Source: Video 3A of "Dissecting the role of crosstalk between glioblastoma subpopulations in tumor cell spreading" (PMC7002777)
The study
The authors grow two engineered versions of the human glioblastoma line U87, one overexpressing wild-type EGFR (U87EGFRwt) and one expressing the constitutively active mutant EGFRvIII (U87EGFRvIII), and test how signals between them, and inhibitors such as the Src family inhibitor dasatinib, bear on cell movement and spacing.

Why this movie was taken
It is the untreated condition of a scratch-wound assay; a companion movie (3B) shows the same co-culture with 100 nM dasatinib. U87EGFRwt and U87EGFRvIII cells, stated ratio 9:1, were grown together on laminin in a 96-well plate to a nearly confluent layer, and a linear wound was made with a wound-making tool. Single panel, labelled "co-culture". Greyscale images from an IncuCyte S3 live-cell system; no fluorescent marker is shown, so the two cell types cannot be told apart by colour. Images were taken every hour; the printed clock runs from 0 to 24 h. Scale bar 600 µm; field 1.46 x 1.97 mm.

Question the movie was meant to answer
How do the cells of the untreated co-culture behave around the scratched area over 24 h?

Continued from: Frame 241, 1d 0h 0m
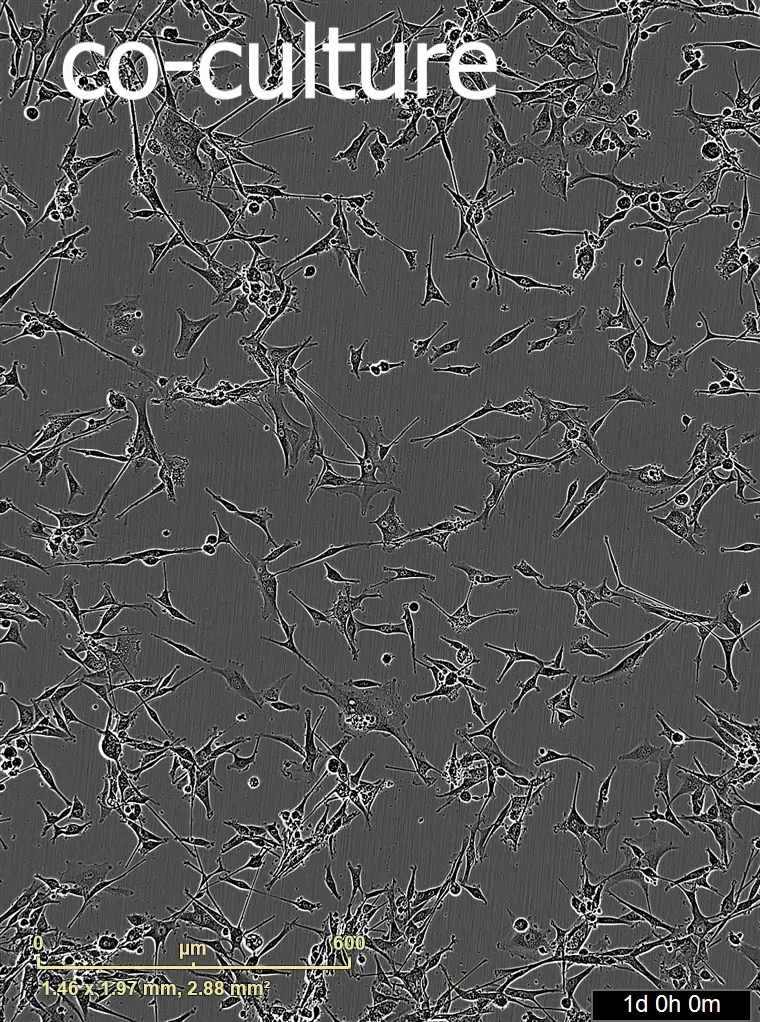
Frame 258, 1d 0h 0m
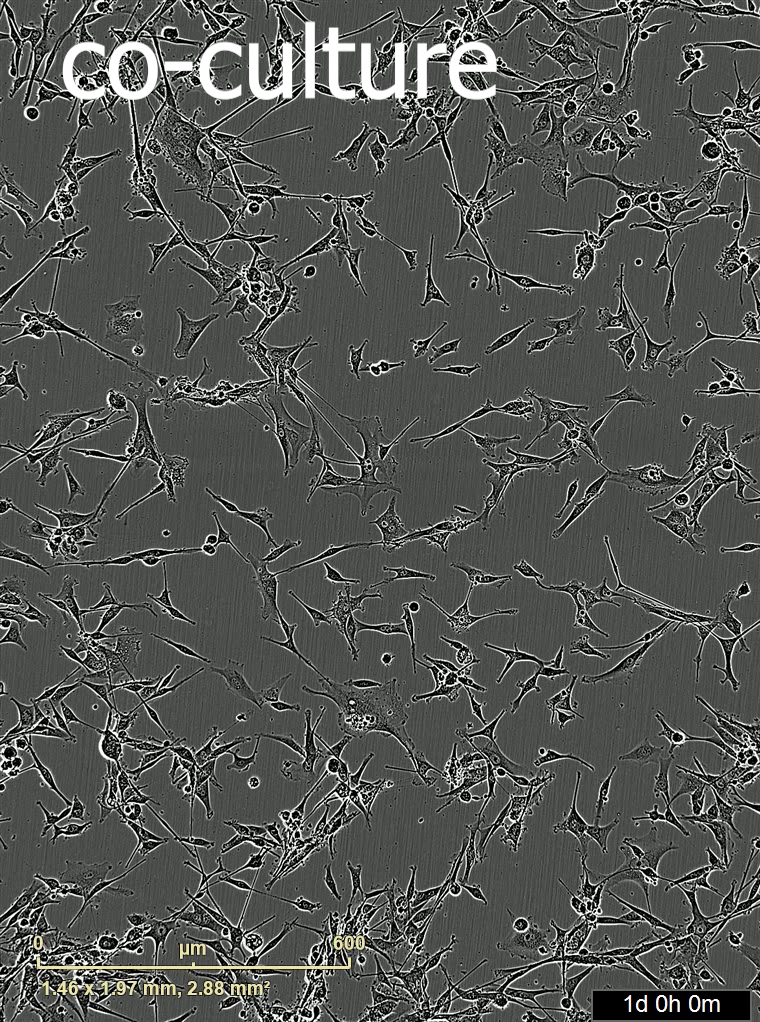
The cells show no change because the clock still reads 24 h. This is the last hourly image held on screen, so the stillness is not evidence that migration has stopped or that the wound has reached a stable end state. The hourly images do show that filling slowed beforehand: the cell-covered part of the former wound grew by about 2% of its area per hour until 20 h, but by less than 1% per hour since.

The cells of the upper margin and those in the former gap now form a similarly sparse network, with bare laminin behind the front as well as ahead of it, while the deepest lower population remains denser. Dispersal from the margins is only part of the supply. The covered area of the whole field has grown by about half, although the upper population behind the wound thinned only modestly and the lower one hardly at all. Cells must therefore also have spread more widely, entered from outside the field or divided, and this movie cannot separate those shares.

The two probable daughters also differ: one stays short and separate, while the longer one appears to reach the neighbouring strand, so they may already be re-forming contacts at different rates. Which cells carry EGFRvIII, and whether Src activity sustains this dispersal, remains unresolved here.

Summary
Glioblastoma cells move here as weakly cohesive, mesenchymal-like individuals: protrusion and laminin adhesion probably carry them forward, while contraction and rear release reshape them and break their links. In other work on these lines, EGFRvIII cells make EGFRwt cells faster and more persistent through Src (PMC12921552); this movie does not measure that signalling. At 0 h, the wound was about 750 µm wide and nearly empty. Crowded margin cells re-spread by 3 h, then one upper group accelerated to about 45 µm per hour. It loosened from 8 h, halted after 9 h, and fell back by 12 h as its leading cells turned along the edge, while the rest of both margins kept advancing. From 12 to 20 h, single cells and short chains did most of the closing. One binucleate cell from the lower margin crossed and met the upper front by 16 h, then turned back; other contacts formed from 21 h. Filling slowed after 20 h. By 24 h, a sparse, changing network filled the wound, with bare laminin between cells and several probable divisions in or beside it.

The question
Untreated co-culture cells enter the wound from both sides and largely populate it within 24 h, but by dispersal and transient linking, without forming a continuous sheet. The movie answers this descriptive question clearly: 0 h shows the empty wound, 12 h the uneven, partly edge-aligned fronts, 16 h the first cell to cross, and 22–24 h the bridges and network. It answers the wider question only partly. In the companion dasatinib well, most cells round up within about an hour and gather into clusters, and cells cover roughly 11% of a matching central strip at 24 h, against about 41% here. This supports a need for Src family activity, but that wound began wider, and dasatinib also inhibits other kinases. Without markers, leaders cannot be assigned to EGFRwt or EGFRvIII; without single cultures, crosstalk cannot be tested. One field per condition gives no measure of variability between wells.

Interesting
1. Giant, apparently multinucleate cells spread and reshape repeatedly but advance little. Their protrusion may be uncoupled from body movement by strong or widespread adhesions. I am confident of the behaviour, not of the cause; nuclear and paxillin labels with traction force microscopy would test it.

2. Polarity lasts very differently between neighbours. Leading cells linked in rows turn along the wound edge, at 12 h and again near 18 h, and their groups stall, whereas a lone binucleate cell keeps its heading from 11 to 17 h, crosses the gap and turns back only among the upper cells. Tension along chains, contact inhibition or differences in intrinsic persistence could explain this. I am confident of the track, not of the cause; cutting links with a laser, imaging every few minutes and labelling EGFRvIII cells would separate these.

3. Cells divide in and beside the wound. A cell at the upper front rounds up at 22 h, appears as a pair at 23 h and as two spindles at 24 h; another, behind the lower front, shows chromosome-like bands at 20 h and is a pair at 21 h; a third pair appears behind the upper front at 15 h. Filling is therefore not purely migratory, but the contribution is unknown. A histone reporter, or a mitotic blocker with cell tracking, would measure it.

